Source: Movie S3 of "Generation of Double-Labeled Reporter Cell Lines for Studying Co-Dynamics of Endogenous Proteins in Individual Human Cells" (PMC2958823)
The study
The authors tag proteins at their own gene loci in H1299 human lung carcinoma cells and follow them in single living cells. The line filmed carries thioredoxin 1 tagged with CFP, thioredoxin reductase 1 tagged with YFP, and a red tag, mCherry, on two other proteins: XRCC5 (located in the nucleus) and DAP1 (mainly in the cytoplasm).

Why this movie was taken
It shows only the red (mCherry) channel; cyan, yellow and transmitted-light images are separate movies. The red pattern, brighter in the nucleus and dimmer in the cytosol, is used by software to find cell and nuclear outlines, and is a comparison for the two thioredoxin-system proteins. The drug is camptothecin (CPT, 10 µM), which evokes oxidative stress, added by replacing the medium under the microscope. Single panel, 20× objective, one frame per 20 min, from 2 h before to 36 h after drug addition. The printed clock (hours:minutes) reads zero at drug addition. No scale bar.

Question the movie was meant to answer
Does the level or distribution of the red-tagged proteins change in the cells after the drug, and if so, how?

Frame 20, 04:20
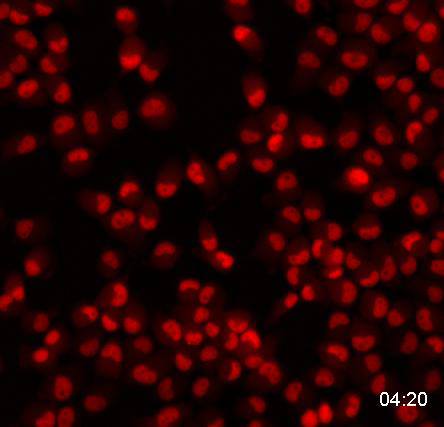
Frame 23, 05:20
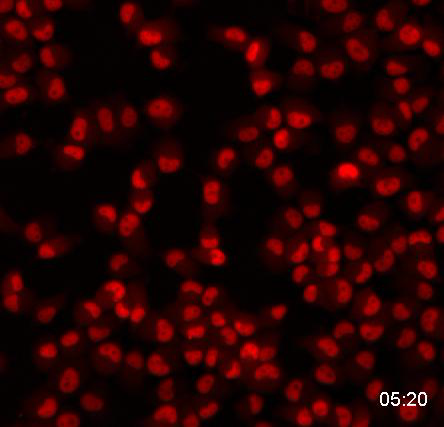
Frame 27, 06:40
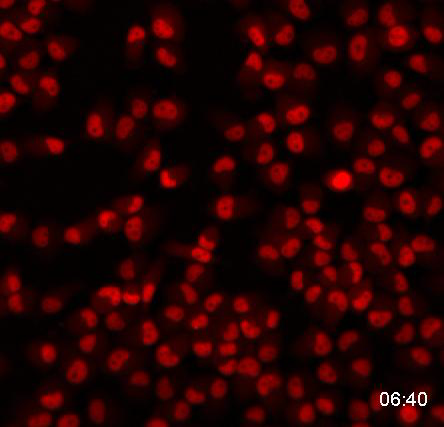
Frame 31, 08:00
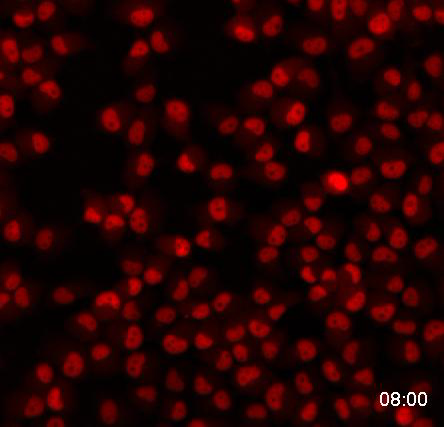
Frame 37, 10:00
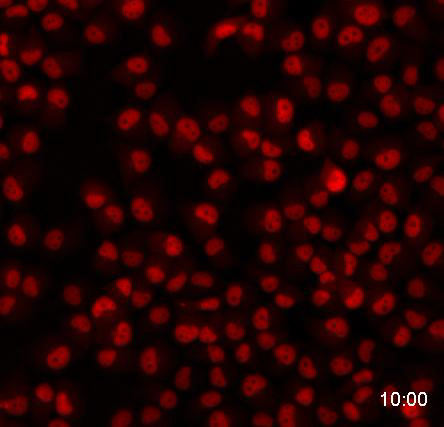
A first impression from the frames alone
The cell that backs out of a prophase-like state early is the one that enters mitosis about 26 h later and exits with several nuclei. Seen: one traceable nucleus becomes compact, intense and featureless by 04:20 to 06:40 and holds that state for hours without its signal mixing. By 12:00 it flattens and shows dark spots again. It stays the brightest nucleus nearby, flattens against one side by 24:00, becomes a large, round, evenly mixed cell by 33:00, stays so through 34:40, and is replaced by irregular adjoining nuclei from 35:00. It is the only clear mitotic entry after 04:20. Established: DNA damage can reverse early prophase, and H1299 cells lack p53, which weakens long-term arrest. Inference: a cell stopped at the brink of mitosis may keep its mitotic drivers and so be the likeliest to escape, with damaged chromosomes then missegregating. This suggests that position in the cycle at the time of arrest, rather than chance, predicts escape. It is a single cell.

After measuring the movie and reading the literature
A drug-arrested cell divides late into three parts
One lung cancer cell went into division about 33 hours after a DNA-damaging drug and broke into about three pieces; it had partly rounded and flattened again a day earlier, but this single case does not show that the early event caused or predicted the late one.

The test that the main claim needs, whether cells that reverse early are more likely to divide late, cannot be run here: there is one dividing case, no DNA or cyclin marker and no untreated control. What counts exist do not favour it. Of five bright, low-texture or rounded-and-reflattened cells examined, one was seen to divide late. Three of the others are weak matches; the fourth, at the lower edge, rounded and flattened more plainly at 06:20-11:20, with no division seen, though the clock hides part of its path.

The ending is well supported for this one cell. Its nucleus links without a break from 04:20 to 36:00, and the cell is found in the phase, cyan and yellow movies, which share the same field. It rounds at 32:40; at 33:00 its red signal, until then nuclear, fills a smooth disc, as expected when the nuclear envelope opens. After about two hours it breaks up, and by 35:20 about three bodies with phase borders and red signal are present. Rounding alone does not give this: among four readable cells that rounded smoothly late, red mixed in only this one; the other three kept a localised red peak and were undivided at the end. Sampled phase frames after 25 h show one completed division, this one. An earlier ordinary division is seen at 04:00-04:40. Slippage or later re-fusion is not excluded.

The beginning is weak. The nucleus was not compact; it was about as large as the largest tenth. Its featureless look is partly display clipping. Phase does show retraction and nucleoli hard to see from about 05:00 to 09:00, relaxing by 11:00-12:00, but a numerical phase index did not recover. An aborted mitotic entry and a merely thickened cell both fit.

A simpler account is that a large, bright cell, perhaps G2 or polyploid, escaped late and divided abnormally; cell-cycle position and mechanism are inferred, not seen. The source paper stops its analysis at 25 h, and the text read and figures opened show no such event. The nearest paper opened found antephase cells less able to recover after radiation, opposite to the proposed rule. Others tie escape from cisplatin arrest to late S/G2 and damage to multipolar mitosis. What is left as new is one track joining a possible early reversal, a day's delay and a three-way exit under camptothecin.

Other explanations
1) The early state is only retraction and thickening of a bright cell, with clipping hiding nucleoli. For: clipping in frames 20-34; nucleus large; phase retraction. Against: nucleoli also hard to see in phase; frame 18 unclipped without holes. About 0.6.
2) Late rounding is apoptosis. For: many neighbours round and bleb after 29 h. Against: 3 of 3 readable comparison round cells (E, F, G) keep red localised; the target mixes, stays smooth, splits, and one body spreads. About 0.07.
3) Slippage to one multinucleate cell, not cleavage. For: bodies still touch; 1 h seen. Against: phase borders between bodies. About 0.25.
4) Early state and late escape are not causally linked; both may follow from a large, bright or high-ploidy cell. For: size and brightness already high. Of 5 bright low-texture or rounded-and-reflattened cells looked at (target, A, B, C, D), 1 was seen to divide late. A, B, C did not divide to frame 115 but are weak matches, as they did not round; D rounded at 06:20-08:00 and reflattened, with its late identity uncertain under the clock. Stands at about 0.65.
5) Track swap: about 0.03.

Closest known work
Nearest opened: PMC5007458 (passages). Same: live imaging shows that cell-cycle position at damage decides later mitotic entry. Differs: antephase cells were LESS able to recover (lost cyclin B1, became senescent); recovery came from earlier G2. Radiation, other lines (RPE-1, HMEC-1, MCF-10a, U2OS). It runs against the proposed rule.
PMC5029634 (opened, passages): cisplatin, 'checkpoint slippage' in about 14%, attributed to late S/G2; entry at about 3.5 h, not about 33 h.
PMC10482915 (opened, passages): DNA damage response gives multipolar spindles and abnormal progeny in HeLa; other agents, no earlier reversal.
PMC5418196 (abstract only): residual Cdk activity after damage in G2. PMC8656038, PMC7564076, PMC5341406 (abstracts only): mitotic catastrophe; checkpoint recovery; dynamic proteomics with earlier CPT work.
Left as new: one H1299 cell, under CPT, with a possible early reversal, about a day of delay and a three-way exit in one track.

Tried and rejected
Compaction by area: against the claim (larger than neighbours). Clipping: against a plain reading of featureless. Identical frames: none. Bright low-texture hunt: other examples exist; A, B, C did not divide. Edge cell D: automatic track failed under the clock; viewed instead, no division seen. Phase nucleolus index: did not recover after frame 34, so it does not support nucleoli returning; granules and halos confound it. Uniform-disc screen: poorly specific, 61 pre-drug hits in 7 frames. Total red in a 22 px disc fell from about 95-106 to 70 before mitosis, cause not separated from neighbours and focus. Late round cells E, F, G as possible extra mitoses: red stayed localised; H unreadable. Needed but impossible here: cyclin B1/CDK1 sensor, histone marker, untreated control, and many cells with known early state.

